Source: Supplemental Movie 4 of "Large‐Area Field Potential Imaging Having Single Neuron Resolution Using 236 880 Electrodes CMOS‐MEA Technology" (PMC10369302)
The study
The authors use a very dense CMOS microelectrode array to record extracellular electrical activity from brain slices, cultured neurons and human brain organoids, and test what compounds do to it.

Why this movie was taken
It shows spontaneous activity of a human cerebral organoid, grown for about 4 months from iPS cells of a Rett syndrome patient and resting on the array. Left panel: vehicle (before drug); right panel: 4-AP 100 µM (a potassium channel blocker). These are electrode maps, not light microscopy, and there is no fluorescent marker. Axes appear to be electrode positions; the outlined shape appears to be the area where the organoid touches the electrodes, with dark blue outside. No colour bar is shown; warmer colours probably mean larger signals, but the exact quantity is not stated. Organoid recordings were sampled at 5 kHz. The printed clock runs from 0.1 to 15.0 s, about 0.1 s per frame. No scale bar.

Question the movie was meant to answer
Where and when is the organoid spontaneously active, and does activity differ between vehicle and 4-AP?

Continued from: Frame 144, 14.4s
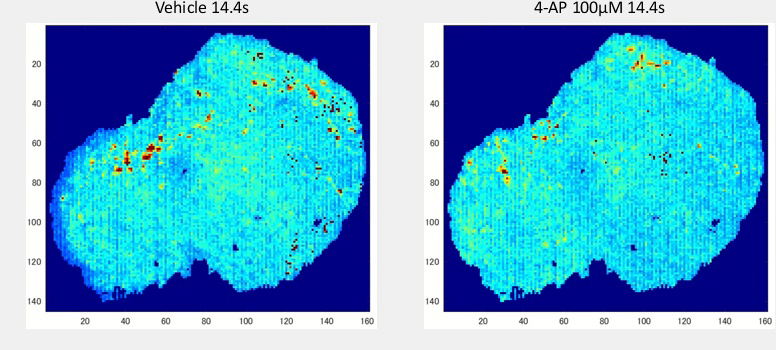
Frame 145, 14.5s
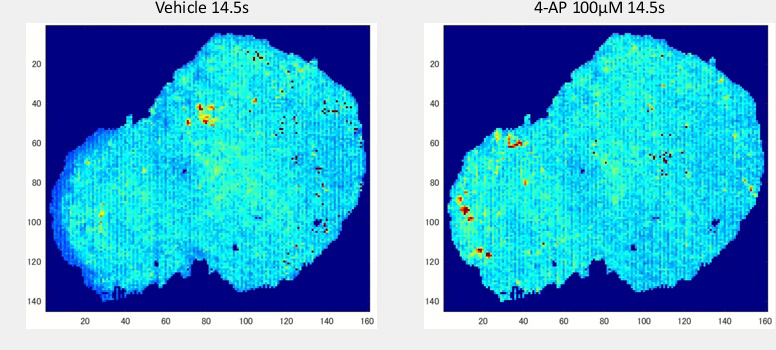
The vehicle burst has shrunk to its hub. Within 0.1 s, the junction neurons that had just fired fall silent, as do the groups in the upper-outer larger lobe. A compact cluster above the notch fires instead, in the hub that was strong at 14.2–14.3 s and nearly dropped out at 14.4 s, with only a weak group in the smaller lobe and one spot inside the upper larger lobe. The hub neurons probably regain excitability within about 0.2 s while their partners are still refractory or depleted, so their output recruits almost no one at this step. Local recurrent excitation within the hub, or late input from the junction, could each explain the return.

With 4-AP, firing leaves the pole and notch edge and moves to the smaller lobe's outer rim and upper margin, with a faint group at the larger lobe's far edge. Rim firing while the hub chain is quiet repeats the pattern of 13.6 and 13.9 s. Yet at 12.9 s the rim fired together with the hub and junction, so it is not locked out of step with them; rim neurons more probably follow a rhythm of their own.

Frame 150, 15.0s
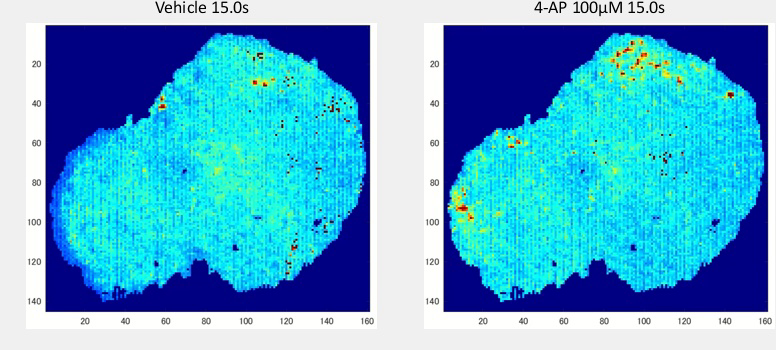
With 4-AP, firing pulses on and off every 0.2 s. The pole fires at 14.6, 14.8 and 15.0 s, with chains at or beside the notch in the first two; 14.7 s is sparse and 14.9 s almost silent. At 15.0 s the hub is silent while the pole fires densely with the smaller lobe's rim and upper margin, near sites active at 14.5 s. The rim is therefore not simply out of step with the pole, and both regions can fire without visible hub activity. Because the pole's active sites change between pulses, several neurons are probably taking turns rather than one group firing at 5 Hz.

In vehicle, the burst rebounds at 14.6 s around the hub and in the upper smaller lobe, as excitability returns to some partners, then fragments into brief pole, notch and smaller-lobe groups. By 15.0 s only the short row and a notch-side focus stand out, both also active at 14.6 s.

Across the movie, 4-AP probably raises the firing rate of existing groups more than it synchronises the whole network: untreated tissue alternates between quiet and large shared bursts, while treated tissue fires almost continually in changing combinations. One organoid cannot prove it.

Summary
Neurons in this Rett-patient organoid form many small groups, at the smaller lobe and its rim, the notch, the "hub" just above it, the upper pole and the upper-outer larger lobe, that can fire alone or together. Untreated, about half of the 0.1 s frames are nearly silent apart from one short row. Network bursts break this quiet at 2.4, 3.5, 5.8 and 14.2–14.4 s, with a smaller one at 9.5 s. The first four recruit far more groups at once than chance overlap would, so they are probably synaptically coupled. They ignite within one or two frames; the last reaches the junction beside the notch only at 14.4 s, as the pole falls silent, then rebounds around the hub at 14.5–14.6 s. Depletion, after-hyperpolarisation or inhibition could end them.

With 4-AP, almost no frame is silent and median activity is about four times higher. The widest events, at 0.9–1.0, 1.6 and 14.0 s, exceed vehicle's first two bursts but reach only about a third of the 5.8 s burst. Most other 4-AP frames are no more coincident than independently timed groups would give. Blocking Kv1 and Kv3 channels, present at some central terminals (PMC4917754), probably raises excitability and release, so groups fire again sooner.

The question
Where: activity favours the smaller lobe, notch, hub, pole and upper-outer larger lobe in both conditions. When: vehicle alternates quiet with bursts, while 4-AP fires almost continually, swelling and thinning. Activity does differ: on average about 59 electrodes are active per frame with 4-AP against 24 in vehicle, but peak recruitment is larger in vehicle (about 580 against 200). So 4-AP mainly increases how often local groups fire, not how large bursts become. In a related assembloid recording, 4-AP raised spike counts and spike synchrony (PMC12392918, one sample); this movie clearly shows only more activity. Each frame probably shows the largest signal in its 0.1 s, so order within a frame and propagation are unresolved. One organoid, 15 s, an unstated scale and no washout or time control leave drift or changed contact possible.

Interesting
1. The same sites recur in both conditions: about 45% of electrodes active in vehicle are also repeatedly active with 4-AP, against about 12% when the maps are shifted. Fairly confident; test with spike sorting and AMPA/NMDA blockers.

2. Some groups keep their own rhythm. The pole streak fires about every 0.55 s throughout 4-AP, but in vehicle it is mostly seen every 0.7–0.9 s from 6.3 to 9.6 s; vehicle's rim pair fires every 0.7 s from 1.5 to 3.6 s, and neither needs a network burst. They may be intrinsically pacing neurons. Moderately confident; in other organoids some spiking survives synaptic blockade (PMC9338020), so test whether these rhythms do.

3. Vehicle's short row in the upper larger lobe fires in 63 of 150 frames, in long bouts, but in only 6 with 4-AP, opposite to the general increase. It could be inhibited, lost from contact, or driven into depolarisation block, as fast-spiking interneurons are in mouse slices in 4-AP (PMC12295800); intermittent electrode noise in vehicle is not excluded. Low confidence; test raw waveforms, tetrodotoxin and washout.

4. The lower larger lobe stays quiet even with 4-AP. It may be rich in progenitors, damaged, immature or poorly contacting. The pattern is solid, the cause unknown; test with stimulation, impedance mapping and SOX2, MAP2 and caspase staining. An isogenic MECP2-corrected organoid would show whether Rett matters.

